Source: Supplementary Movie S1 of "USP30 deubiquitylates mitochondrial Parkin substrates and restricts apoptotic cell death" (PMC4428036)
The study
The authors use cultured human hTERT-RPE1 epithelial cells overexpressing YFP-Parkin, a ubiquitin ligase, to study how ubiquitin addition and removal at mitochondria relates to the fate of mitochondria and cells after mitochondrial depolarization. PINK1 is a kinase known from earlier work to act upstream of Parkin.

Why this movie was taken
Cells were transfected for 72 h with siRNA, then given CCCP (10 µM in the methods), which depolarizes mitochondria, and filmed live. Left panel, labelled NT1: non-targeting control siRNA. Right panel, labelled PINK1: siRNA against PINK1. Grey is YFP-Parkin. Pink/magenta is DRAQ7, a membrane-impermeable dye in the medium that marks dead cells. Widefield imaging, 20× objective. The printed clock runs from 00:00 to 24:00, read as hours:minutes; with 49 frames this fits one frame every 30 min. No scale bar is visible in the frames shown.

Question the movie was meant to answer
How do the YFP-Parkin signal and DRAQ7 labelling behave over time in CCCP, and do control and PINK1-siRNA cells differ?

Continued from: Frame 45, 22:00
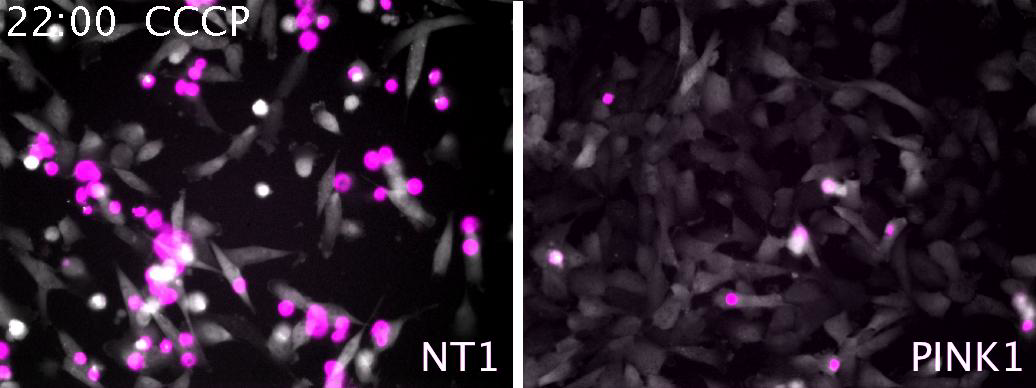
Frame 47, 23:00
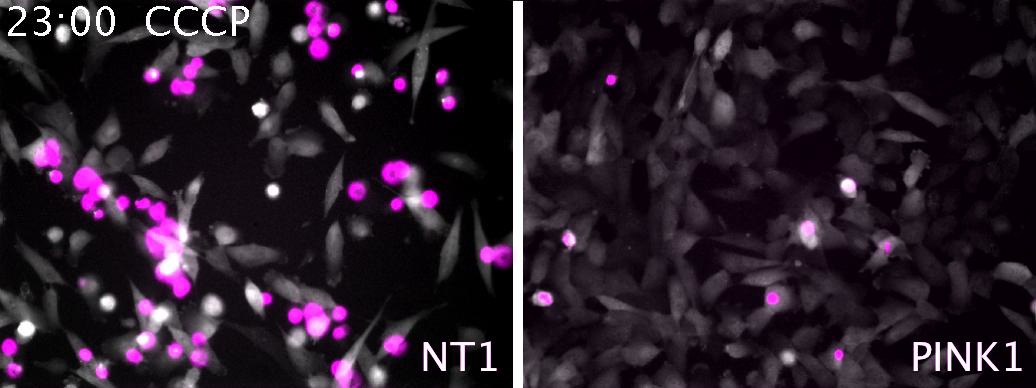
Control survivors keep cycling between compact and extended shapes while death stays at its plateau, with roughly fifty to fifty-five DRAQ7-labelled nuclei. From the large corpse cluster, one smooth-YFP cell pushes a rounded body outward on a thin stalk by 22:30, then becomes a spindle by 23:00. A neighbour elongates, then rounds and brightens; mitosis, temporary retraction or early collapse could explain this.

The spindle carrying a labelled nucleus shortens into a bright, DRAQ7-negative lens, leaving that nucleus beside it. This favours an attached corpse over the engulfment suggested at 22:00. Its brightening probably reflects thickening rather than renewed Parkin recruitment, since no foci appear.

PINK1-silenced cells keep Parkin diffuse and their layer spread. A newly seen labelled body enters at the field edge, so the count does not signal a rise in death. One corpse shifts relative to its neighbours, probably carried by live cells. One elongated, DRAQ7-negative cell becomes knobbly by 23:00, possibly retracting or starting to bleb.

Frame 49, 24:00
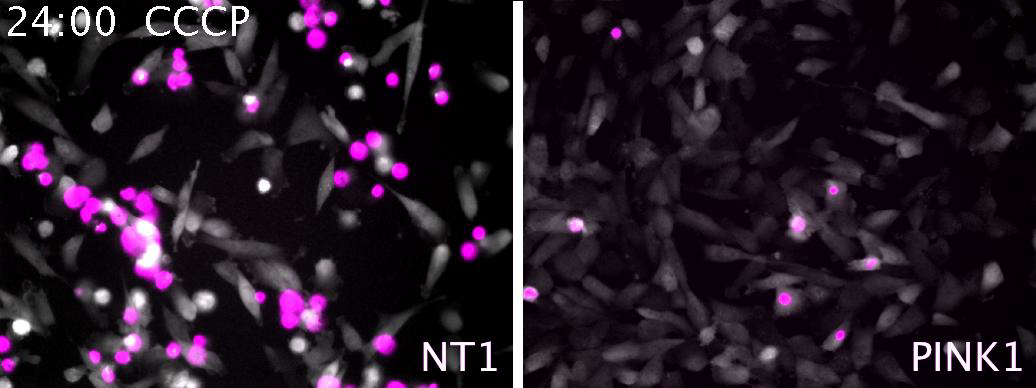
At the end of the movie, control cells still show delayed death beside motile survivors. Across the central gap, a compact body, probably the foci-bearing cell that collapsed at 19:30, first takes up DRAQ7 at 23:30 and labels more strongly by 24:00. If so, membrane rupture trailed collapse by about four hours, twice the earlier estimate, again consistent with apoptosis before secondary rupture. The round body in the gap stays sealed. Otherwise the count holds near fifty to fifty-five. One smooth-YFP cell withdraws from the large corpse cluster as a thin spindle, and corpse groups separate as live cells move among them.

PINK1-silenced cells finish with Parkin diffuse, a largely continuous layer and about eight labelled nuclei. One bright labelled corpse loses most of its YFP by 23:30, keeping a compact labelled nucleus, probably through Parkin leakage. The knobbly cell is not identifiable afterward.

Sustained depolarization thus kills many control cells only when PINK1 is present, but the movie cannot show whether Parkin's mitochondrial activity is the direct cause.

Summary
PINK1 senses mitochondrial depolarization. From other work, PINK1 stabilizes on damaged mitochondria, phosphorylates ubiquitin and Parkin, and so recruits Parkin to ubiquitinate the outer membrane.

At 00:00 both populations held diffuse YFP-Parkin and few DRAQ7-labelled nuclei. In control cells, Parkin moved into perinuclear specks, almost certainly mitochondria, by 01:00–01:30, and these merged into compact foci by about 04:00. The cells retracted from about 04:30, opening gaps in the sheet. Death followed asynchronously: about nine labelled nuclei at 06:00 became fourteen at 08:30, twenty-five at 10:30, forty-five at 14:00 and fifty at 15:30, then stayed near fifty to fifty-five, with single late deaths and some corpses overlapping. Several cells shrank or fragmented before taking up DRAQ7, consistent with apoptosis followed by secondary rupture, but some contracted cells re-extended. Most attached survivors ended with smooth YFP-Parkin and kept moving.

PINK1-silenced cells kept Parkin mostly diffuse, divided repeatedly until at least 18:00, and held a largely continuous layer with roughly eight to twelve labelled nuclei from 00:30 onward.

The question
The movie answers the descriptive question clearly: control cells cluster Parkin and many later die, whereas PINK1-silenced cells do neither to any comparable extent. The frames at 01:30–03:00 show the difference in Parkin; 08:30, 15:30 and 24:00 show the diverging DRAQ7 labelling. The control frame at 20:30 is out of focus and should be excluded.

It answers the mechanism only partly. Death requires PINK1 here, but Parkin's mitochondrial activity, mitophagy and caspases were not tested. In other work, PINK1 and Parkin can promote apoptosis by driving loss of the survival protein Mcl-1 (PMC6885512), which would fit. One field per condition, without an untreated control, a knockdown measurement or a rescue, limits generality. DRAQ7 also reports late membrane failure, misses sealed dying cells and cannot count detached ones.

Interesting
First, some attached control cells lost their Parkin foci without dying (09:00–10:30), and smooth survivors later re-spread. They may have cleared mitochondria, or Parkin may have come off. Another control field of this study also becomes smooth, whereas cells marked EPOX, probably the proteasome inhibitor epoxomicin, keep their foci and mostly die late, so proteasome activity may be needed for the loss. I am confident of the focus loss, unsure of its cause. Single-cell tracking with a matrix marker and mt-Keima, with and without lysosome or deubiquitinase inhibitors, would help.

Second, retraction began about three hours before DRAQ7 labelling rose, and rupture trailed collapse by half an hour to about four hours. The longest delay can be followed in one cell from 19:30 to 23:30, apart from the blurred frame. That cell had probably already contracted onto corpses at 14:30 and recovered by 16:30, so contraction alone does not mark commitment. Live caspase and adhesion reporters with a caspase inhibitor could separate early detachment from apoptosis.

Third, PINK1-silenced cells divided repeatedly in CCCP yet became more elongated late on. Glycolysis may support division, while the shape change may be a slower, PINK1-independent stress response. Division is fairly certain, its energy source a guess. Glycolysis inhibition, ATP sensors and vehicle-treated silenced cells would test this.

